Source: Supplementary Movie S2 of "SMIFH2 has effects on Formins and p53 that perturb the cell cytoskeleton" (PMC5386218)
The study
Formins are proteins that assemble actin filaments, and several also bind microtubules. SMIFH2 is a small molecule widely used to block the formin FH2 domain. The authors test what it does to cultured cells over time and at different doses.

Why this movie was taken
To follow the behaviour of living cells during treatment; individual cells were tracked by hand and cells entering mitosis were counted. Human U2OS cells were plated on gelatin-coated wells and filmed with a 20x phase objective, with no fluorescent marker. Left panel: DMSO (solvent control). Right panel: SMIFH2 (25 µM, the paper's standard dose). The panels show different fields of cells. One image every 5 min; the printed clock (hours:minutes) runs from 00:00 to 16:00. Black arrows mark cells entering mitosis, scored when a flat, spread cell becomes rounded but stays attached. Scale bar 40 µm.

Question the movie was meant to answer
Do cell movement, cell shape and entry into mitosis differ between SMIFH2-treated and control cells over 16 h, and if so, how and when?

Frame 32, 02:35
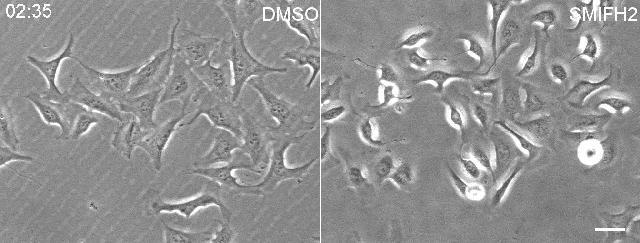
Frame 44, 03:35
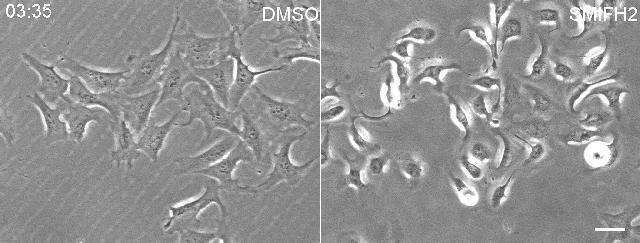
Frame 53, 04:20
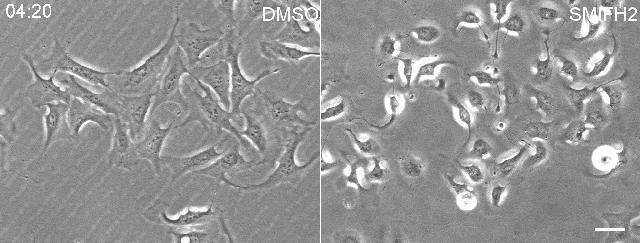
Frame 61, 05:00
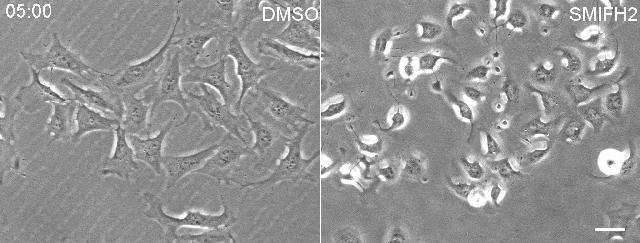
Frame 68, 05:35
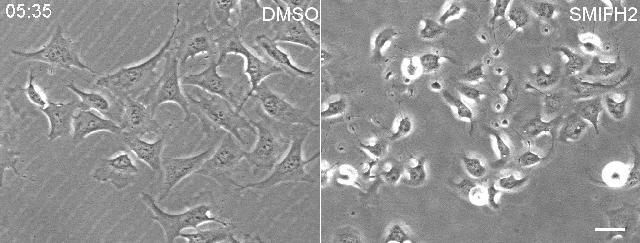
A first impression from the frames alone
SMIFH2 first raises, then lowers, cell-body displacement. Seen, from the hand-marked bodies in the notes: median shifts were 23 against 13 µm (treated against control) at 02:00-04:00, 15 against 20 µm at 04:00-06:00, and 5 against 16 µm at 08:00-10:00. Area is regained while travel is lost. Inference: the early rise may be recoil toward surviving anchors rather than crawling, and later cells may spread without a stable front. A single averaged speed over 16 h would hide both phases.

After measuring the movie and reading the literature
Drug-treated cells move more, then less
In one filmed field, human cells given the formin blocker SMIFH2 moved about twice as far as control cells between 2 and 4 hours and less than control at 8-10 hours; the paper already plots this rise and later fall hour by hour.

The first reader said that SMIFH2 first raises and then lowers how far cell bodies travel, and suggested that the early rise is recoil toward surviving anchors.

The mechanism cannot be settled here: the film has no actin or adhesion marker and no test of contractility. The observation can be checked, in one field per arm, and it holds. Before 2 h the fields do not differ (6.6 µm DMSO, 7.0 µm SMIFH2). At 2-4 h, 27 treated cells moved a median 17.8 µm against 8.9 µm in 19 controls (p=0.0085). At 4-6 h the difference is not significant. At 8-10 h, 27 treated cells moved 6.1 µm against 17.6 µm in 21 controls (p=0.0009); at 12-14 h it is again not significant. The main contrasts survive subtraction of common motion and changes of seed and template. Part of the late gap comes from control cells speeding up.

Abrupt recoil is not supported. No five-minute step exceeded 4.1 µm in 26 treated cells at 2-4 h, although the same tracker recovered 104 of 104 imposed 6.7 µm jumps, and half-hour displacements did not decay significantly. In kymographs along the path, scored once by eye, front and rear edges advanced together in about 10 of 24 treated cells, including the four largest movers. About 6 looked rear-led or slowing, about 5 were unclear and 3 barely moved. About five of the twelve largest movers were crescents with fibres behind. So front-led crawling fits the fastest cells, at about 60% as main cause, while slow tail release remains open for a minority.

The source paper already contains the finding. Its text reports higher speed and displacement at three to five hours, tied to lamellipodia. Fig 3D-E plot the rise, the convergence and the later drift below control for 96-106 cells. Mean hourly displacement here (10.7 and 9.1 µm treated, 6.3 and 7.5 µm control at 2-4 h) resembles Fig 3E. The strong 8-10 h deficit does not appear in Fig 3E, so its size belongs to this field. That one average hides both phases is visible from Fig 3C beside 3D. A later review repeats the result. None of four other movies can test it.

One remainder: the paper says directionality did not change, data not shown. Here paths at 2-4 h were straighter, also among distance-matched movers. But control was straighter by turn angle at 4-6 h, and control tracks are noisier, so I give this one chance in five. Overall: real, already published, and the proposed recoil is not the best cause.

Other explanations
1. Abrupt elastic recoil toward surviving anchors (the reader's): about 10% as the main cause. For: retraction fibres, separations, remnants. Against: 0 of 26 cells took a 5 min step above 4.1 µm, and there is no decay over 2 h for the group. Recoil faster than 5 min but shorter than about 4 µm would be missed.
2. Slow tail release or contraction letting the body glide: about 25% as the main cause. For: about 6 of 24 kymographs look rear-led or slowing, and the tracks are smooth. Against: about 10 of 24 advance at the front body edge too. Probably contributes in a minority.
3. Stage drift: under 5%. Vector-subtracted result holds; speck nearly static but weakly matched.
4. Tracking noise in low-contrast DMSO: under 5% for net displacement; a real problem for directness.
5. One-field sampling: unlikely for the early rise, repeated in the pooled Fig 3D-E; likely for the size of the 8-10 h deficit, nearly absent there in Fig 3E.

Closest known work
Nearest: PMC5386218 (opened; the source): same cells, drug, dose and hourly curves. Differs in cause (lamellipodia, not recoil) and in a smaller late deficit. Nothing in the observation is left as new; only the straightness point and the edge kymographs are additional, in one field.
PMC10218792 (opened): review restating the 3-5 h rise and unchanged directionality; cites slowed NIH3T3 migration at 10 µM.
PMC8121067 (opened): SMIFH2 inhibits myosin 2 and stress-fibre retraction in permeabilised cells; no 16 h migration course in the passages read.
PMC6414652 (opened): 'slingshot' recoil migration in deformable fibres, with sudden jumps unlike here.
PMC8651680 (opened): microtubule loss with compaction but reduced motility.
PMC11524191 and PMC5039689: search openings only.

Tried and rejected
Correlation loss per hour: no clear early peak and mixes shape with travel; not used. Whole-panel registration as drift: driven by moving cells. Retraction remnants as fixed marks: shifted 1-9 µm; replaced by a speck with weak match scores. Share of the largest 20 min step (0.26 v 0.30) and maximum 20 min step (5.0 v 4.6 µm) barely differ between arms and do not by themselves exclude recoil. Track starting 503,145 drifted between cells and was not scored by eye.

